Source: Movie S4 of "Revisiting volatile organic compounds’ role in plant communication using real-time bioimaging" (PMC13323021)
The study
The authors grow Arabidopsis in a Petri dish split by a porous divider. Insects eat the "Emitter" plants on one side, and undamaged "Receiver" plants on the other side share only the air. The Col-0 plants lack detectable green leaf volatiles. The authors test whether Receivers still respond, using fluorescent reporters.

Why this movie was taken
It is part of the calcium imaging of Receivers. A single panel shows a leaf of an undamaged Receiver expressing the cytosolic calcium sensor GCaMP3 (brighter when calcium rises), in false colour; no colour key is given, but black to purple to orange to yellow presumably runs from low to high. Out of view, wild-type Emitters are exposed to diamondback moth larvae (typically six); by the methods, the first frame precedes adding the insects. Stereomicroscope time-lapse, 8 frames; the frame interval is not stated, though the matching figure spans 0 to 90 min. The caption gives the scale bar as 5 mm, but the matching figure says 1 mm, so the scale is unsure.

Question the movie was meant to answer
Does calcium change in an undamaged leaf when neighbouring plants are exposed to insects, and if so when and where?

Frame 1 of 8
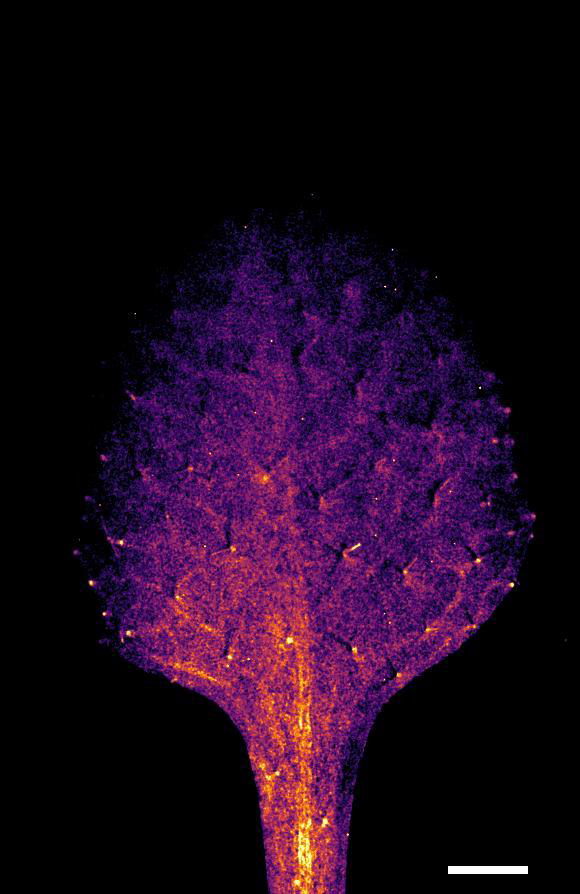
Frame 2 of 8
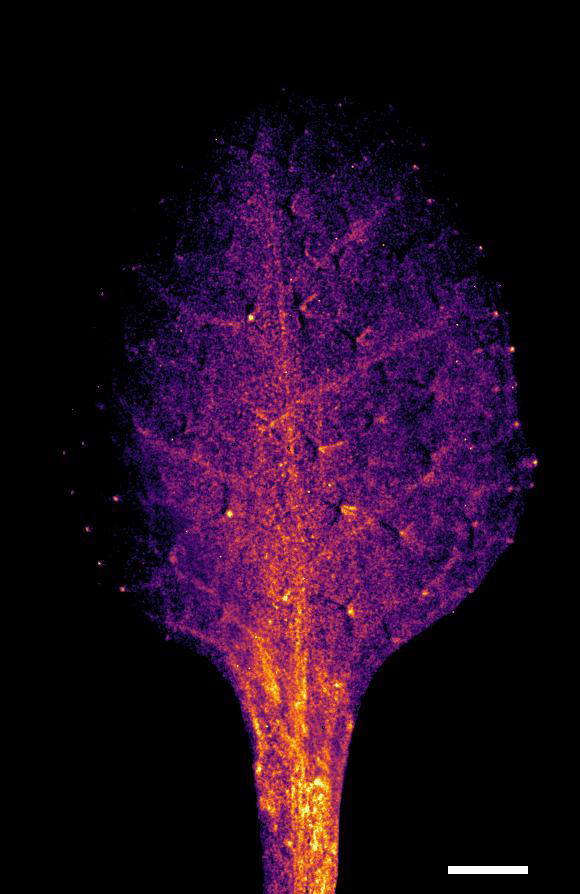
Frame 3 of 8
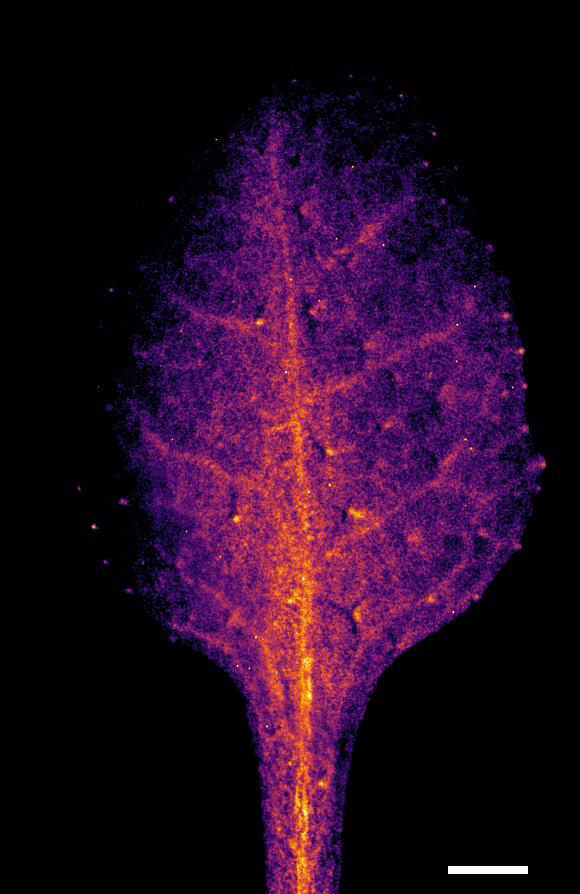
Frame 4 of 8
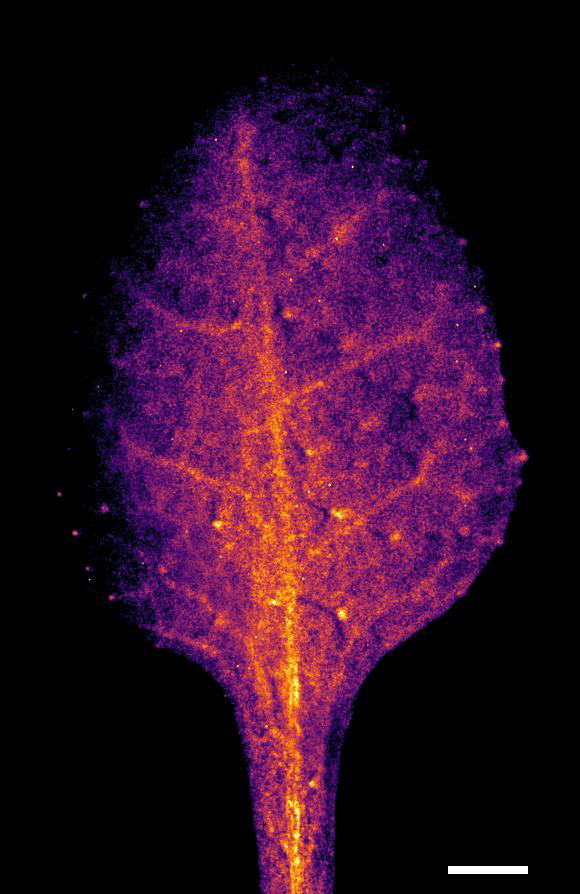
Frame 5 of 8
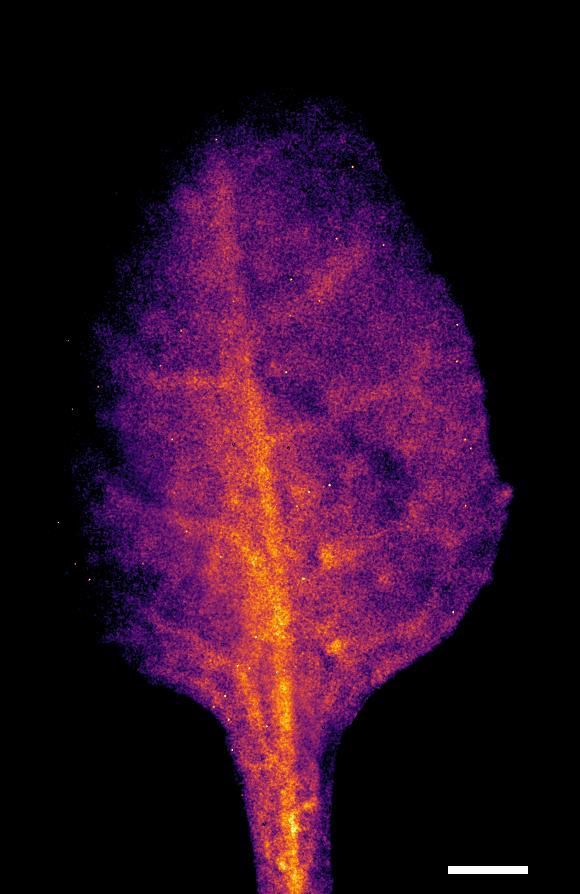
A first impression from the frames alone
The blade-wide calcium rise occurs while the leaf is nearly still, separating it from the main posture changes. Seen in frames: the blade lengthens strongly in projection between frames 1 and 2, then keeps almost the same length through frame 4 apart from a small sideways swing. GCaMP3 in midrib, side veins and intervening lamina climbs from frame 2 to frame 4, while the petiole falls and only partly recovers. At frame 2 the blade is already fully extended in view but still dim, so brightness does not simply follow posture. Established: GCaMP3 brightens with cytosolic calcium, though a single-intensity sensor also follows focus and illumination. Inference: frames 2 to 4 are the cleanest window for a real calcium rise, and the later fall, when tilt and blur dominate, is much weaker evidence. The cause remains open: airborne cues, handling or blue excitation light.

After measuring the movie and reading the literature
Leaf brightens while lying almost still
In one leaf, a calcium sensor brightens across the whole blade while the leaf hardly moves in the image plane, but half or more of that gain is an even layer of extra light that cannot be called calcium without a reference channel.

The question is whether this undamaged leaf brightens for a reason other than changing its pose. In 1 of 1 leaf, the first reader's description holds. Matching veins and trichomes shows the blade keeping its length and width to within 0.5% from frame 2 to 3 and 3 to 4, with a small swing. The same method reports about 5% length change from 1 to 2 and 4 to 5, so it sees movement when present. Yet blade brightness barely changes in those moving steps (55 to 58, 86 to 87) and climbs 48% in the still window, while the petiole falls and partly recovers. In nearly every patch (251 of 252, then 252 of 252) the blade rises, and blurring all frames does not remove this.

The decisive tests cannot be run: there is no calcium-insensitive channel, no no-insect movie and no focus record, and off-leaf pixels are exactly zero. The inference that this is a calcium rise is therefore only partly supported. Projected stillness is also not stillness in depth: bright spots widen, and the distal half stretches 2.7% between frames 2 and 3.

The rise has two parts. From frame 2 to 3, the midrib gains 12-15 units beyond its flanks over most of the blade (5 at the tip), and common blurring does not abolish this. A vascular calcium signal could do this. From frame 3 to 4 the midrib gains nothing extra outside the tip; the blade gains a near constant 17 units (slope 1.01, interval 0.99-1.02). Uniform mesophyll calcium, added light, height change or processing could each produce that. The gain is smaller in base and petiole, which argues against a perfectly flat offset.

Repetition is weak. The armyworm movie also brightens, with a similar offset-like step and a second leaf fragment brightening with it, but that leaf lengthens throughout. Brightening without movement is thus seen in 1 of 2 GCaMP movies.

The paper already displays this leaf: Fig 2a at 0-90 min matches frames 1-4, with a midvein account and no treatment found of lamina, posture or focus. Its no-insect panel does not visibly brighten, but a Receiver beside glr mutant Emitters brightens distally as its posture changes. This leaf also advances to 90 min, unlike the group plot, which peaks at 30 min.

The nearest other paper shows fast leaf-wide calcium from green leaf volatiles, and none from homogenised emitters lacking them. What remains new is a one-leaf separation from in-plane motion. Restrained leaves with a reference protein, insect-free Emitters and unmasked background would decide.

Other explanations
1. Height, tilt or focus change (~30% as main cause of the blade-wide part). For: spots widen, tip half stretches, tip gains proportionally most; near flat, 10 deg of tilt changes projected length only ~1.5% (geometry). A Receiver beside glr3.3 glr3.6 Emitters brightens distally from 0 to 30 min as it changes posture (by eye). Against: the larger posture changes 1-2 and 4-5 leave the blade mean almost unchanged; blur alone should not raise the mean by 48%.
2. Added background light, lamp drift, shading correction or display offset (~25%). For: slope-1 offset from 3 to 4, similar step in S5 with a second leaf fragment brightening in that frame, median 32 to 55; BaSiC shading correction; sharp-edged bright bands in Fig S4. Against: the 3 to 4 gain is graded, 19.5 at the tip, 16-17 over most of the blade, 11.5 at the base, 9.6 in the petiole; the noise test was inconclusive.
3. Light- or handling-evoked calcium, or light-driven leaf optics (~10%). Blue light raises leaf calcium (PMC4915525) and plants receive 300 ms white light per image in the VSP1 protocol; but the stated excitation is 510/20 nm and the no-insect panel does not brighten.

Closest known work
PMC13323021 (source, opened): same leaf and frames; reports the midvein; no registration or posture check.
PMC10582025 (opened), the nearest other paper: GCaMP3 Arabidopsis given volatiles from chewed plants shows calcium rising through the whole plant within 20 min; (Z)-3-hexenal acts within seconds to minutes, tip to base. Same: airborne-cue leaf-wide rise. Differs: green leaf volatiles and fast; homogenised hpl1 plants gave no signal, against the present slow rise without detected GLVs. 
PMC4915525 (opened at passages): reviews blue-light calcium rises in leaves, a rival stimulus.
PMC10511701 (abstract in search only): touch causes tip-to-petiole calcium and leaf lifting.
Left as new: only the separation of the rise from in-plane motion and its split into two parts, in one leaf.

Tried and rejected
Cubic polynomial registration was ill-conditioned and discarded. A 60 px search for frame 1 to 2 was redone with pre-stretching. Nearest-colour inversion was checked against luma inversion (r 0.992). Saturation is negligible (0.02-0.05% of leaf pixels, frames 2-4). Hot pixels reach 255, so they give no intensity reference. Noise-versus-mean was inconclusive for a display offset, because the display mapping shapes it. Blur explaining the midrib-led part was tested and not supported. Control panels could be judged only by eye, as figure files were not available to scripts.

